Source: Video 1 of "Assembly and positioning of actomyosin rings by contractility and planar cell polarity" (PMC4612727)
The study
The authors film the actin cytoskeleton in notochord cells of embryos of the sea squirt Ciona intestinalis. The notochord is a single file of 40 post-mitotic cells. They test what myosin contractility and planar cell polarity do to cortical actin.

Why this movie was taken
It is part of the basic description of normal development, with no drug or mutation mentioned. It covers the period after the cells have lined up in single file. Cells express Lifeact-mEGFP (shown in grey), introduced by DNA electroporation, which binds endogenous actin filaments. The paper calls the faces between neighbouring cells along the row 'lateral domains' and the outer circumferential surface 'basal'. Confocal microscopy; the paper's fluorescent images are maximum projections. One panel, one frame per minute, printed clock 0 to 108 min. The related figure has anterior to the left and 10 µm scale bars; neither is stated separately for the movie.

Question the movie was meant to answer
How is actin distributed in the cortex of each cell, and do its distribution and the cell's shape change over time?

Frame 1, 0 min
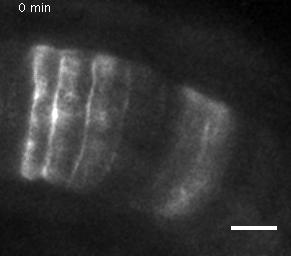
The Ciona notochord is a stiffening rod of post-mitotic cells that, after intercalating into single file, lengthens by changing cell shape rather than by dividing. Each cell starts as a thin disc, like a coin in a stack, with broad lateral faces against its neighbours and a narrow basal rim against the surrounding sheath. From other work, the discs become drum-shaped, shorter across and longer along the body axis, and cortical actomyosin around the rim helps drive this. Lifeact-mEGFP reports filamentous actin, so the movie tests where the cortex is reinforced as the shape changes.

At the start, the cells are still discs, several times wider across than they are long. Actin is most concentrated at the lateral domains, seen as sharp lines crossing the rod, where the cortices of two touching cells can add together. The basal cortex carries weaker, patchy actin, somewhat denser just beside some boundaries, on the same side of each; if anterior is to the left, that is the anterior part of each cell. No distinct ring encircles a cell's middle yet. The dark stretch between labelled cells probably holds cells with little or no reporter, since electroporation is mosaic, so brightness differences between cells need not mean different actin content.

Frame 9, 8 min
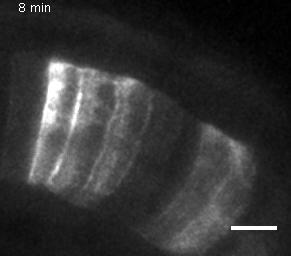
The cells are remodelling their basal actin within minutes, and the end cell is probably already lengthening. Over these 8 minutes the end cell gains about a quarter in length (4.8 to 6.1 µm) and the second nearly a tenth, while the third becomes slightly shorter; such a graded change suggests that the rod also tilts or bends, so not all of it need be growth. Basal actin patches come and go within minutes: one in the third labelled cell sharpens by 3 min and has dispersed by 5 min. In the end cell, though, patches grow and merge into a dense mass beside its outer boundary from about 5 min on. In the next two cells, too, the actin stays on the side seen at the start, leaving the opposite part of each cell sparse. So the bias persists while individual patches do not, suggesting a stable cue that locally favours actin assembly or gathering. Planar polarity is a candidate, but this movie cannot test it.

The lateral domain between the first two cells also gains signal, while the next one becomes fainter and more broken. A changing focal plane could contribute, since the patches stop at a similar level in neighbouring cells. No mid-cell ring is visible yet.

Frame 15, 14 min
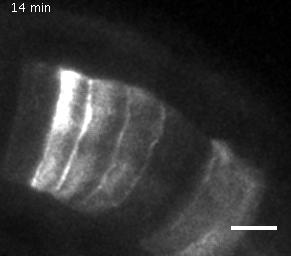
The cells keep turning over their basal actin while holding its bias, and their shape changes little in these 6 minutes: the second cell gains about 6% in length, the other two stay within 2%. In the end cell, the separate patches have fused into a continuous dense band along its outer boundary, still confined to one half of the visible surface; its signal is saturated, so further accumulation would be hidden. The second cell keeps its actin on the same side, although patches there rearrange from minute to minute. In the third cell, the patch at the rim disperses by about 13 min as another gathers farther along the same boundary. That supports a lasting bias built from short-lived assemblies, perhaps through local assembly or actomyosin flow.

The lateral domains now form more continuous lines, so the fading noted at 8 min was not a lasting loss. Because several sharpen together, a changed focal plane may contribute as much as cortical reinforcement. No mid-cell ring has formed.

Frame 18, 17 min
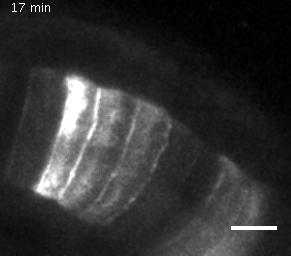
The cells keep remodelling basal actin at nearly constant shape, and in two of them the actin now reaches further from the boundary that it had hugged. In the end cell, the dense band had an almost straight inner edge at 14 min; from 16 min this edge bulges toward the cell's middle, while the band stays anchored at the boundary. In the second cell, a patch gathers close to the boundary at 15 min, and by 17 min the patches lie slightly further inside the cell. This could be actomyosin flow or new assembly ahead of the old, and the saturated signal hides which. It is a small shift, and no mid-cell ring exists.

The lateral domains persist as continuous lines, and boundary spacing is little changed. Faint boundaries now show in the neighbour beyond the end cell and in the dark stretch, supporting mosaic expression; the "end cell" is therefore only the last bright one.

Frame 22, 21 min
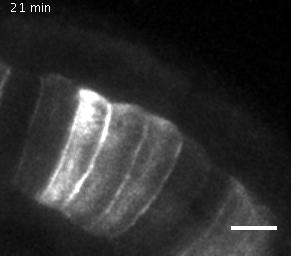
The end cell is now loosening its dense basal actin mass, so even this large accumulation is reversible. The saturated area holds until about 18 min, then loses its solid inner edge and shrinks to roughly half by 21 min, toward one side of the rod, leaving looser actin beside the boundary. The cell's average basal signal falls only slightly, so dispersal of filaments along the cortex may matter more than disassembly, although saturation hides part of any loss. The lateral domain with the second cell brightens and thickens over the same period, so general bleaching or dimming is unlikely to explain the change; a tilt of the rod could contribute. The bulge seen at 16–17 min did not continue as a steady advance toward mid-cell.

In the second cell, distinct patches blur into more even actin, but the side away from the third cell stays denser, so its bias holds. A faint line crosses the third cell at 21 min, but a single frame cannot distinguish an early mid-cell band from a transient patch. In these 4 minutes the third cell lengthens by about 7% and the others by 3% or less either way, so shape change stays slow and uneven. Drift brings another bright boundary into view beyond the faint neighbour, confirming the mosaic labelling.

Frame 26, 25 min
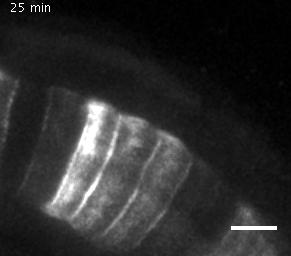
The end cell is rebuilding its basal actin band on the same side, so the break-up seen at 21 min was a fluctuation rather than the end of the bias. From 22 to 25 min, the dense actin extends again along the outer boundary and its inner edge sharpens, while the strip beside the second cell stays sparse. A separate accumulation nearer the other side of the rod brightens around 23–24 min and then loosens. Probably the cue for gathering actin persists while the filaments turn over, though assembly and flow cannot be separated here.

The second cell gathers new patches by 25 min, some well inside its boundaries, so its bias remains weaker than the end cell's. The faint line across the third cell is gone by 22 min, so it was most likely a transient patch rather than an early mid-cell band.

The lateral domain between the first two cells thins, especially toward one rim, undoing its earlier gain; focus or tilt may contribute. The cells show no consistent elongation.

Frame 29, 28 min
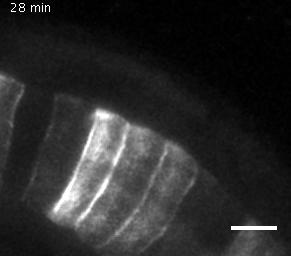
The end cell is dismantling its basal actin band for a second time, so the mass rebuilt by 25 min was short-lived. Its saturated stretch mostly disperses within a minute, while the accumulation nearer the other side of the rod intensifies at 26 min, loosens at 27 min and partly regathers at 28 min. Separate parts of one cell's basal cortex are therefore not rising and falling together. Probably local assembly or myosin-driven gathering competes with rapid disassembly; two break-ups are too few to call it a rhythm.

The looser actin is still denser toward the outer boundary, but now spreads partway toward the second cell, so the bias is weaker, not lost. The second cell's patches also disperse and re-form, leaving a sparser strip beside the third cell.

The lateral domains stay sharp throughout, including the end cell's outer one, now distinguishable from the basal mass. This suggests a steadier actin population there. There is no mid-cell ring yet, but the cells are changing shape slowly: the end cell is now about 40% longer and the second about 20% longer than at 0 min, and the end cell's lateral domains are a few percent shorter.

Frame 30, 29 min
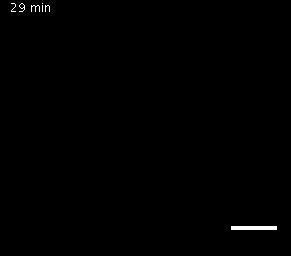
The cells' behaviour at 29 min is unknown, because this frame holds no image data. Lifeact-mEGFP disappears from every cell at once, and so does the faint haze of the surrounding embryo, while the printed clock and scale bar remain. Real actin disassembly could not do this: even when the end cell dismantled its basal band, the lateral domains and background stayed visible. A skipped or blanked time point is most likely, perhaps while the embryo was refocused or re-centred, though the frame cannot show why.

The last evidence therefore remains that of 28 min: disc-shaped cells, continuous lateral domains, a weakened one-sided bias in the end cell's basal actin, and no mid-cell ring. Because basal patches can form or disperse within a minute or two, individual patches cannot be followed securely across this gap. A jump in brightness or position afterwards could also come from the imaging rather than the cortex.

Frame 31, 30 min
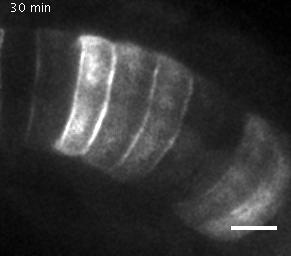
The cells come through the blank time point with their actin organisation intact, confirming that the loss of signal at 29 min came from the imaging rather than from actin disassembly. At 30 min, the end cell's basal actin forms two separate accumulations with a sparser stretch between them. Both lie closer to its outer boundary than to the second cell, though slightly inside that boundary, so the bias persists while its continuous band remains broken. Whether these are the 28 min patches or newly gathered ones cannot be told across the gap.

The second and third cells carry only diffuse, weakly patchy basal actin, while their lateral domains stay sharp and continuous, again suggesting a steadier population there. Beyond the dark stretch, a labelled region has a dense band running across the rod, but its cell boundaries are too indistinct to call this a mid-cell ring. The clearly outlined cells are still broad discs. The embryo sits differently in the field, and boundary spacing differs by 3–5% in both directions from 28 min, which this shift alone could produce, so the gap gives no evidence about elongation.

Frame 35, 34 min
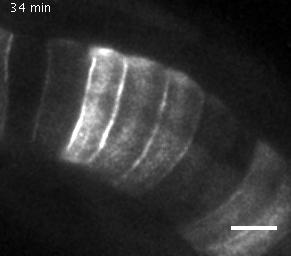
The second cell's basal actin is now loosely concentrated away from both lateral domains, an arrangement that could precede a mid-cell band. From 32 to 34 min, diffuse patches gather at different points around the rod and by 34 min roughly line up along its middle, with the clearest sparse strip beside the third cell. The patches still change each minute and do not form a continuous ring, so this is only a candidate.

The end cell keeps its bias while turning actin over: its two accumulations spread into a looser band by 31 min, separate again at 32 min, then become more diffuse, always leaving the strip beside the second cell sparser. Its basal cortex also brightens strongly at one edge of the rod at 33–34 min. Local gathering is possible, but neighbouring rims brighten too, so a focus change may contribute.

The lateral domain between the second and third cells breaks at 32 min and partly reconnects, so its apparent steadiness is not absolute. All three cells are about 3–4% longer than at 30 min, which fits slow elongation but is close to the uncertainty for so short an interval.

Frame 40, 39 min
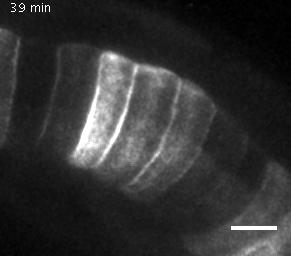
The end cell is going through a third cycle of gathering and loosening its basal actin, again on its usual side. Patches that were still separate at 35 min give way at 36 min to a dense mass against part of the outer boundary. The mass is most compact at 38 min, then by 39 min spreads into a looser band that thins toward the second cell. Recurrence in the same half of the cell supports a lasting local cue acting on short-lived filaments, probably through pulsed assembly or myosin-driven gathering.

The second cell keeps its diffuse actin mainly away from its boundaries. Patches change each minute, but the sparse strip beside the third cell persists, and by 39 min a broad, uneven band runs along the cell's middle. This strengthens the mid-cell candidate, although it is not yet a sharp ring.

The broken lateral domain between the second and third cells is continuous again by 39 min, so its gap was temporary or due to focus. Boundary spacing changes too little and too unevenly to show elongation.

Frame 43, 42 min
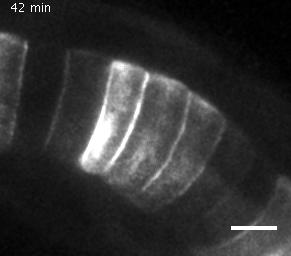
The end cell is gathering its basal actin again, its fourth dense accumulation on the same side. The loose band of 39 min condenses by 40 min into a patch just inside the outer boundary, then grows at 41 min into a saturated mass against that boundary. By 42 min the mass is compact with a sharp inner edge. A separate accumulation nearer the other side of the rod peaks at 41 min and loosens as the main mass tightens, so stretches of the same cortex still behave independently. Pulsed contraction drawing filaments together would fit this tightening, but local assembly could too.

The second cell keeps its diffuse actin away from both lateral domains. By 42 min part of it forms short streaks running around the circumference, as filaments in a future ring might, but the band is patchy and incomplete.

The lateral domain between the second and third cells fades in part at 40 min and recovers, possibly through focus. Boundary spacing grows by only 1–4% in these 3 minutes, but the slow gains add up: the end and second cells are now about 40% longer than at 0 min. The end cell has reached this length while its basal actin is still one-sided.

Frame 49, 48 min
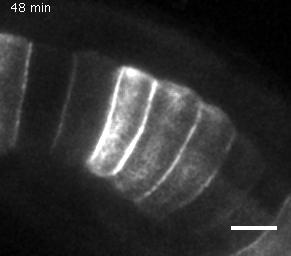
The end cell dissolves its fourth dense actin mass but keeps its basal bias. The mass of 42 min largely disperses by 43 min, partly regathers at 44 min as a broader, grainier patch, then breaks up again. From 45 to 48 min, looser patches replace it, some reaching toward the cell's middle, yet the half beside the outer boundary stays denser and the strip beside the second cell sparser, much as at 42 min. Losing the dense mass therefore does not by itself shift the actin toward mid-cell.

The second cell still concentrates diffuse actin between two sparser margins. The short streaks of 42 min are lost, though, so the band persists as a zone of changing patches rather than an assembled ring.

The lateral domains strengthen: the end cell's outer one and the one between the second and third cells gain about a third in signal while basal and background signal stay level. Filaments probably accumulate there, though domains lying more upright to the viewer would also look sharper. The second and third cells' basal rims now bulge slightly, with a notch at their shared boundary, perhaps because cortical tension rounds the free surface, though tilt could contribute. The end and second cells hold their length, while the third gains about 5%.

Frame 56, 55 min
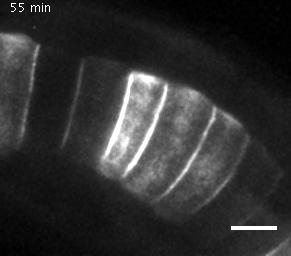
The cells are now concentrating basal actin toward their middles, and for the first time the end cell shares this pattern. Its densest zone moves from near the outer boundary to just short of mid-cell between about 48 and 51 min and stays there, and the cell does not rebuild a large saturated mass along that boundary. Its loose patches rearrange each minute but largely stay within the cell, and by 55 min they form an uneven mid-cell band, with a sparser strip beside the second cell and a narrower one along much of the outer boundary. Actin is still denser on the outer side than beside the second cell, so the bias is fading rather than gone.

The second cell's patches join into a more continuous band around its middle, while the third gathers a broad central patch. The same trend in three neighbours supports a shift in where the cortex assembles or retains actin, perhaps a precursor of a contractile ring, though none is sharp yet.

The lateral domains keep gaining signal relative to the basal cortex. The second and third cells lengthen by about 5–6% while the end cell holds its length, and the end cell's lateral domains become slightly shorter, so slow narrowing and elongation accompany the actin shift.

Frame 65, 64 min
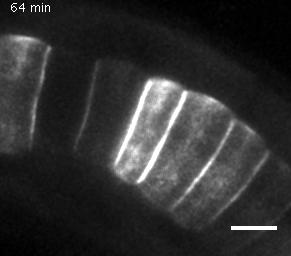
The cells are holding basal actin away from their lateral domains, so the mid-cell shift reported at 55 min has lasted, but no cell has tightened it into a ring. In the end cell, patches gather toward one rim by 58 min and toward the opposite rim at 61–62 min, then loosen by 64 min. They leave a sparser strip beside the second cell and never rebuild the dense mass along the outer boundary. The second and third cells keep broad, fluctuating central bands, and the labelled cell beyond the dark stretch also gathers actin away from its boundary. Probably the cortex now favours assembly or retention near mid-cell, while individual filaments still turn over quickly.

The lateral domains stay strong, and all of them become straighter, the end cell's two losing about half their curve, perhaps as forces between neighbours balance, though a change in tilt could also flatten them. The free rims still bulge between notches at the boundaries, consistent with cortical tension. The cells are elongating together: each gains about 5% in length, while the lateral domains shorten slightly. Tilt alone would not lengthen and narrow three neighbours at once.

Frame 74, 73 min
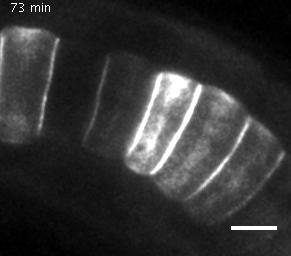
The cells are consolidating their basal actin into mid-cell bands while they go on elongating slowly. In the end cell, actin gathers near one rim by 66–68 min and loosens by 70 min. It then condenses by 73 min into a saturated patch near the opposite rim and a streak farther around, both near mid-cell though still slightly toward the outer boundary. This dense mass no longer hugs that boundary, which strengthens the shift in where the cortex gathers filaments. The second cell's patches line up into a broad band with sparse strips on both sides, while the third keeps a weaker one. Beyond the dark stretch, a cell now seen between both boundaries also concentrates actin midway. The bands remain uneven, probably through continuing turnover.

The end cell lengthens by about 7%, the second by 3% and the third hardly at all, while most lateral domains shorten slightly. Together with the earlier gains these changes fit discs becoming drums, with neighbours progressing at different rates. The end cell's lateral domains stay nearly straight, so their flattening has lasted so far.

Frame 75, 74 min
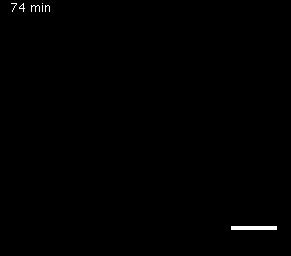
The cells' behaviour at 74 min is unknown, because this is a second blank time point like the one at 29 min. Lifeact-mEGFP signal vanishes from every cell together with the haze of the surrounding embryo, which actin disassembly could not cause; the cells came through the earlier gap with their actin organisation intact, so the same is likely here.

The last evidence is therefore that of 73 min: basal actin gathered in uneven bands near mid-cell, between strong lateral domains, in cells that have been lengthening slowly. Basal patches turn over within a minute or two, so the end cell's dense patch and streak may have been replaced by the time signal returns. The mid-cell position of the bands has outlasted many such patches, and is the feature to compare across the gap. Because the embryo may have been refocused or re-centred, an abrupt change in brightness or boundary spacing afterwards should not by itself be read as contraction or elongation.

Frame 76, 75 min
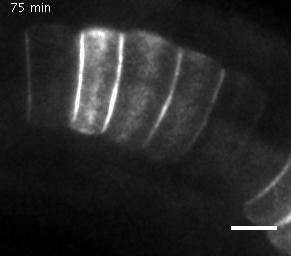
The cells come through the second blank time point with their mid-cell actin bands in place, so the loss of signal at 74 min came from the imaging. In the end cell, basal actin is densest at one rim and continues as an uneven streak around the middle to a smaller patch near the opposite rim, with sparser cortex toward the second cell. The gap hides whether these are the 73 min assemblies or replacements, but their position again outlasts patch turnover, as expected if a mid-cell cue keeps gathering or retaining filaments.

The second cell keeps a broad band between two clear margins, though it thins partway across and is not a closed ring. The third cell keeps a weaker, more diffuse central zone. All three cells and the surrounding haze are about a quarter dimmer than before the gap, so this shared drop reflects the imaging, not actin loss.

The lateral domains remain continuous and bright; they look more curved than at 73 min, which the embryo's changed position could explain. The free rims still bulge between them, consistent with cortical tension. The cells remain wider than long, and one frame after the gap cannot show further elongation.

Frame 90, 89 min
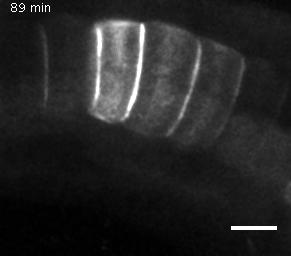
The cells are probably still elongating, while each holds its basal actin near mid-cell. Boundary spacing grows about 5–10% in the end and third cells but hardly in the second, while several lateral domains shorten, including the end cell's outer one. The labelled cell beyond the dark stretch also moves further from the third cell, as expected if the cells between them lengthen too, though straightening or tilt of the rod could contribute.

The end cell's dense rim patch disperses by 80 min. Its band then becomes more continuous, splits in two at 84 min, partly rejoins by 87 min, and at 89 min forms a streak around the middle near one rim and a looser patch near the other. The sparse margins on both sides outlast these changes, so the mid-cell cue persists while filaments turn over. The second cell keeps a weak central band and the third a fainter one.

The lateral domains stay strong. Mid-cell contraction could drive the narrowing, but no rim shows a furrow, and tension is not measured here.

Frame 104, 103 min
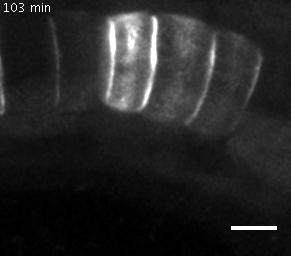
The end cell is drawing its basal actin into a narrower mid-cell band, so the cortical reinforcement is becoming more ring-like, though still uneven. Actin gathers in loose patches at 91 min, loosens with a faint circumferential line by 94 min, and at 98 min forms a narrow, nearly continuous band from rim to rim. By 103 min it has condensed near one rim into a saturated streak midway between the lateral domains, with a gap before a looser patch near the other rim. This would fit actomyosin pulling filaments into alignment around the circumference, but local assembly could also do it.

The second cell's central patches still change, including a star-shaped cluster at 96 min that soon disperses. Its band stays broad, so neighbours concentrate actin to different degrees.

Elongation is slow and uneven: the second cell lengthens by about 5%, the end cell's mid-line length hardly changes, and the lateral domain between the second and third cells shortens slightly. Tilt could account for much of this. Lateral domains stay strong and no rim furrows.

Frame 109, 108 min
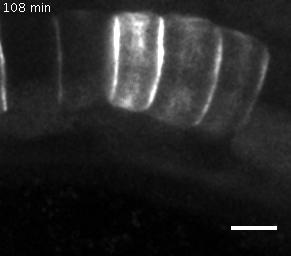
The end cell takes its mid-cell actin apart and rebuilds it in the same place, so the narrow streak of 103 min was a passing state rather than a step of steady tightening. It loosens by 104–105 min, regathers at 106 min, becomes a branched cluster at 107 min, and by 108 min is again a dense streak running to one rim, with a separate patch near the other. Repeated return to mid-cell suggests a lasting cue acting on short-lived filaments, probably through pulsed actomyosin gathering or local assembly.

The second cell's central patches shift toward one rim, still leaving sparse margins, and the third keeps a faint band. Length changes in these 5 minutes are at most about 5% and uneven, too small to read on their own.

By the end, basal actin that began biased to one side lies near mid-cell, while lateral domains remain strong. The cells are much longer than at 0 min, the end cell about 9 µm against 5 and the second about 12 against 7, but still wider than long. Their bands are uneven and no rim furrows, so a mature contractile ring is not shown.

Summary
Notochord cells lengthen the rod by turning from discs into drums while their cortical actin is reorganised. At 0 min, actin marks the lateral domains, and patchy basal actin lies toward the same side of each cell. In the end cell, basal actin repeatedly gathers against one boundary and disperses, with dense masses at about 12–18, 23–25, 36–38 and 41–42 min. The second cell shows a broad mid-cell zone by 34–39 min. The end cell's densest zone moves to just short of mid-cell between about 48 and 51 min, and from 73 to 108 min it keeps rebuilding an uneven mid-cell band. Meanwhile the lateral domains gain on the basal cortex: between the second and third cells, their signal relative to basal actin roughly doubles from about 30 to 64 min and stays high, though a better viewing angle may contribute.

From 0 to 108 min, the end cell nearly doubles in length (about 4.8 to 9.2 µm, if the scale bar is 10 µm), the second gains about two-thirds and the third about 30%, while their lateral domains shorten by roughly a quarter to a third. Each few-minute interval adds only a few percent. Tilt alone is unlikely to explain both changes. Myosin-driven gathering probably contributes to the actin changes, but myosin is not visible. The blank frames at 29 and 74 min are imaging gaps, and the dimming after 74 min is shared by the background.

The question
The movie answers this partly. Actin is concentrated at lateral domains throughout, and increasingly so, whereas basal actin changes position: one-sided at 0 and 25 min, central in the second cell at 39 min, and near mid-cell in the end cell at 73 and 108 min. Shape change is clear between 0 and 108 min: all three cells lengthen and narrow, although they remain wider than long. The mid-cell band is never a sharp, closed ring, and no furrow forms. Anterior is not stated for this movie, so the initial side can be called anterior only if it is to the left; in other work, myosin and planar polarity proteins gather at the anterior end of these cells soon after they line up [PMC4417934]. Saturation, mosaic expression and few cells prevent firm quantification.

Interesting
1. The end cell begins changing shape before it has a mid-cell band: it is about a third longer by 25 min, when its basal actin is still one-sided. Earlier work describes an equatorial actomyosin band and constriction from the onset of elongation [PMC3913557], so other forces, perhaps lateral or one-sided basal tension, may help at first. Moderately sure, since much of this gain falls in the first 8 min, when the rod may also tilt; test with 3D cell measurements and timed laser cuts of each actin population.

2. The end cell and second cell roughly conserve volume, if treated as cylinders: the estimates stay within about 10–20% while length rises by two-thirds or more. This agrees with the constant volume reported for this phase [PMC3913557], so shape change may not require swelling. Tentative for this movie; test with a membrane marker and 3D reconstruction.

3. Basal actin gathers and disperses within minutes, and separate stretches of one cell act independently, yet the favoured position lasts much longer. Local assembly or contraction pulses may act on a slower positional cue. Flow is also possible: in other recordings basal actin moves toward the equator at about 2.4 µm/min [PMC3913557], too fast to follow at one frame per minute. In this study's Video 2, the central actin band shifts to one lateral domain after myosin inhibition, so myosin activity probably helps hold it at mid-cell. Sure of turnover, unsure of mechanism; test by imaging myosin with Lifeact at intervals of seconds, photobleaching, and acute inhibition of myosin or actin assembly during the 48–51 min shift.

